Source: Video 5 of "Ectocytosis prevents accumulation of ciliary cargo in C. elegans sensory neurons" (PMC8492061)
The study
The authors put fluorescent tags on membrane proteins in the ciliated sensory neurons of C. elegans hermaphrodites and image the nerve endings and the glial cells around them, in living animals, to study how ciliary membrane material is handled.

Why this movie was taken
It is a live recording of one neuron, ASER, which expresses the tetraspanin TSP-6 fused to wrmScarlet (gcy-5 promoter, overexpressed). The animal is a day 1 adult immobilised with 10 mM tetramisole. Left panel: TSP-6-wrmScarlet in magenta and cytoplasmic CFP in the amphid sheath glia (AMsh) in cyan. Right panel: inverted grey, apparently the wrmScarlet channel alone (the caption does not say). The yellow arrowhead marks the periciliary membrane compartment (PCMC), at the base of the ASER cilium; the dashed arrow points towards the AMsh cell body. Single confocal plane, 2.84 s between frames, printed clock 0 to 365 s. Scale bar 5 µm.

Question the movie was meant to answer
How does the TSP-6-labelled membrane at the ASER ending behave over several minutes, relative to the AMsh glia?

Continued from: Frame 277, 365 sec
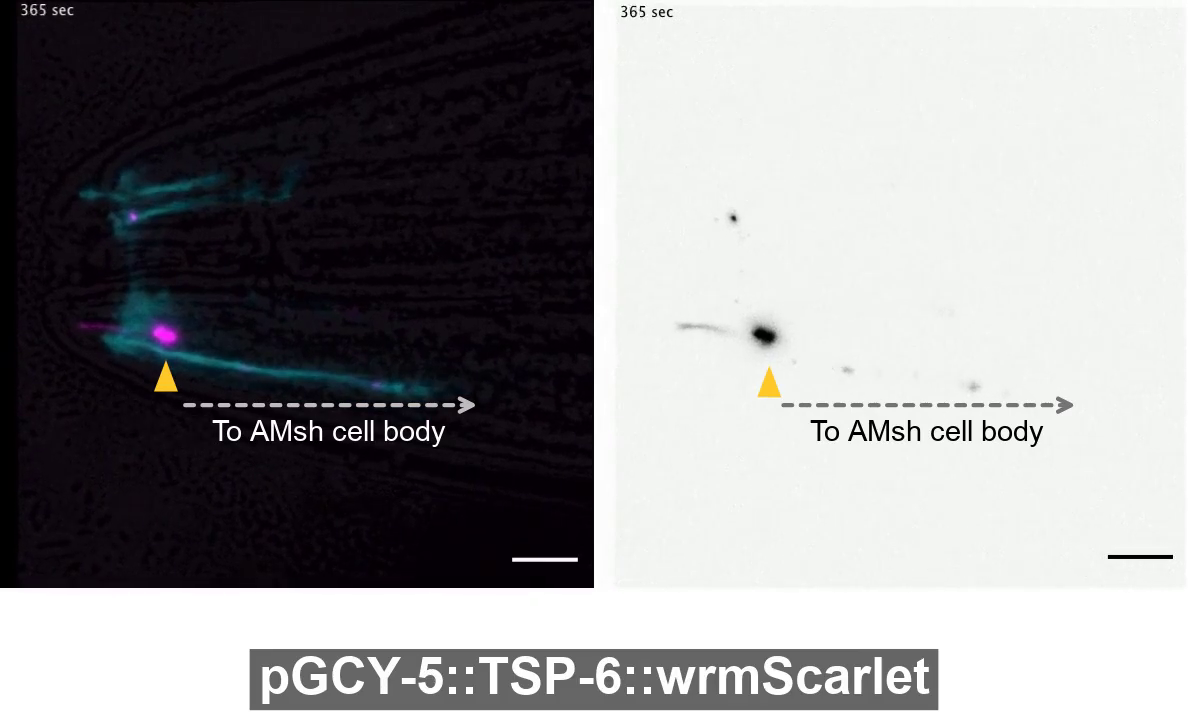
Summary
ASER's salt-sensing cilium sits within the tissue wrapped by AMsh. Membrane cargo reaching the ciliary base can enter the cilium, be retrieved, or leave. AMsh is known to engulf fragments of another ending it wraps, that of AFD, and to carry them toward its cell body at about 1 µm/s (PMC8079151).

Here ASER kept its brightest TSP-6 in the PCMC from 0 to 365 s, and no vesicle was seen to separate. The bright core shrank from about 1.8 to 1.1 µm across, mostly after 190 s, and a two-lobed outline emerged from about 290 s. The spot in the opposite glia shrank too, so bleaching and focus are the likeliest causes.

TSP-6 puncta already lay along AMsh at 0 s. The brightest stayed parked, including one about 16 µm behind the PCMC that became compact by 110 s. Smaller ones moved slowly toward the cell body: one by about 2 µm between 20 and 60 s, and one by about 3 µm between 190 and 230 s, starting beside a parked spot 5.5 µm behind the PCMC.

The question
The movie answers the question partly. TSP-6-labelled membrane forms a persistent store at the ASER ending (0, 95, 190, 285 and 365 s), while separate puncta lie along the CFP-filled AMsh process, best seen at 0 and 190 s. Some of these move away from the PCMC at about 0.05–0.07 µm/s. Because gcy-5 should drive expression in ASER, this arrangement supports earlier neuron-to-glia transfer followed by slow, intermittent movement in the glia. It does not show transfer happening: no budding, scission or uptake is visible. A punctum appears just behind the PCMC at 30 s, but release and entry into the plane look the same. One plane cannot confirm that each punctum is inside AMsh; some could be dendritic carriers, which would run the same way. The saturated PCMC could hide small losses, and a carrier moving at 1 µm/s would cover several micrometres between images and could not be followed.

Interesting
1. AMsh's parked compartments have small mobile neighbours. One punctum pulled away from the spot at 5.5 µm and travelled to 9.5 µm; another crept from about 3 to 1.5 µm from the main punctum between 150 and 310 s. I am confident of the movements, less so that the first came out of the parked spot. Fast volumetric imaging with glial RAB-5, RAB-7 and lysosomal markers would show whether endosomes are exchanging cargo.

2. The opposite glia carries a TSP-6 spot near its tip, ring-like at 0 s and compact from 95 to 365 s. From about 240 s a faint CFP ribbon joins the two glial tips close to it. The two AMsh endings are reported to fuse in about half of dauer larvae (PMC8607169); here the ribbon could be fusion, contact or overlapping thin flaps. The spot could be membrane from ASER, weak expression in another neuron, or autofluorescence. I am confident of spot and ribbon, not of their meaning. Photoactivating a marker in one glia would test continuity, and ablating ASER early would test the spot's source.

3. ASER's visible cilium reaches from about 4 µm beyond the PCMC centre at 0 s to nearly 7 µm at 365 s, while its base fades from view. Tilt or focus drift is much likelier than growth, since the two ends change in opposite ways. Fast z-stacks with a second ciliary marker would test this.

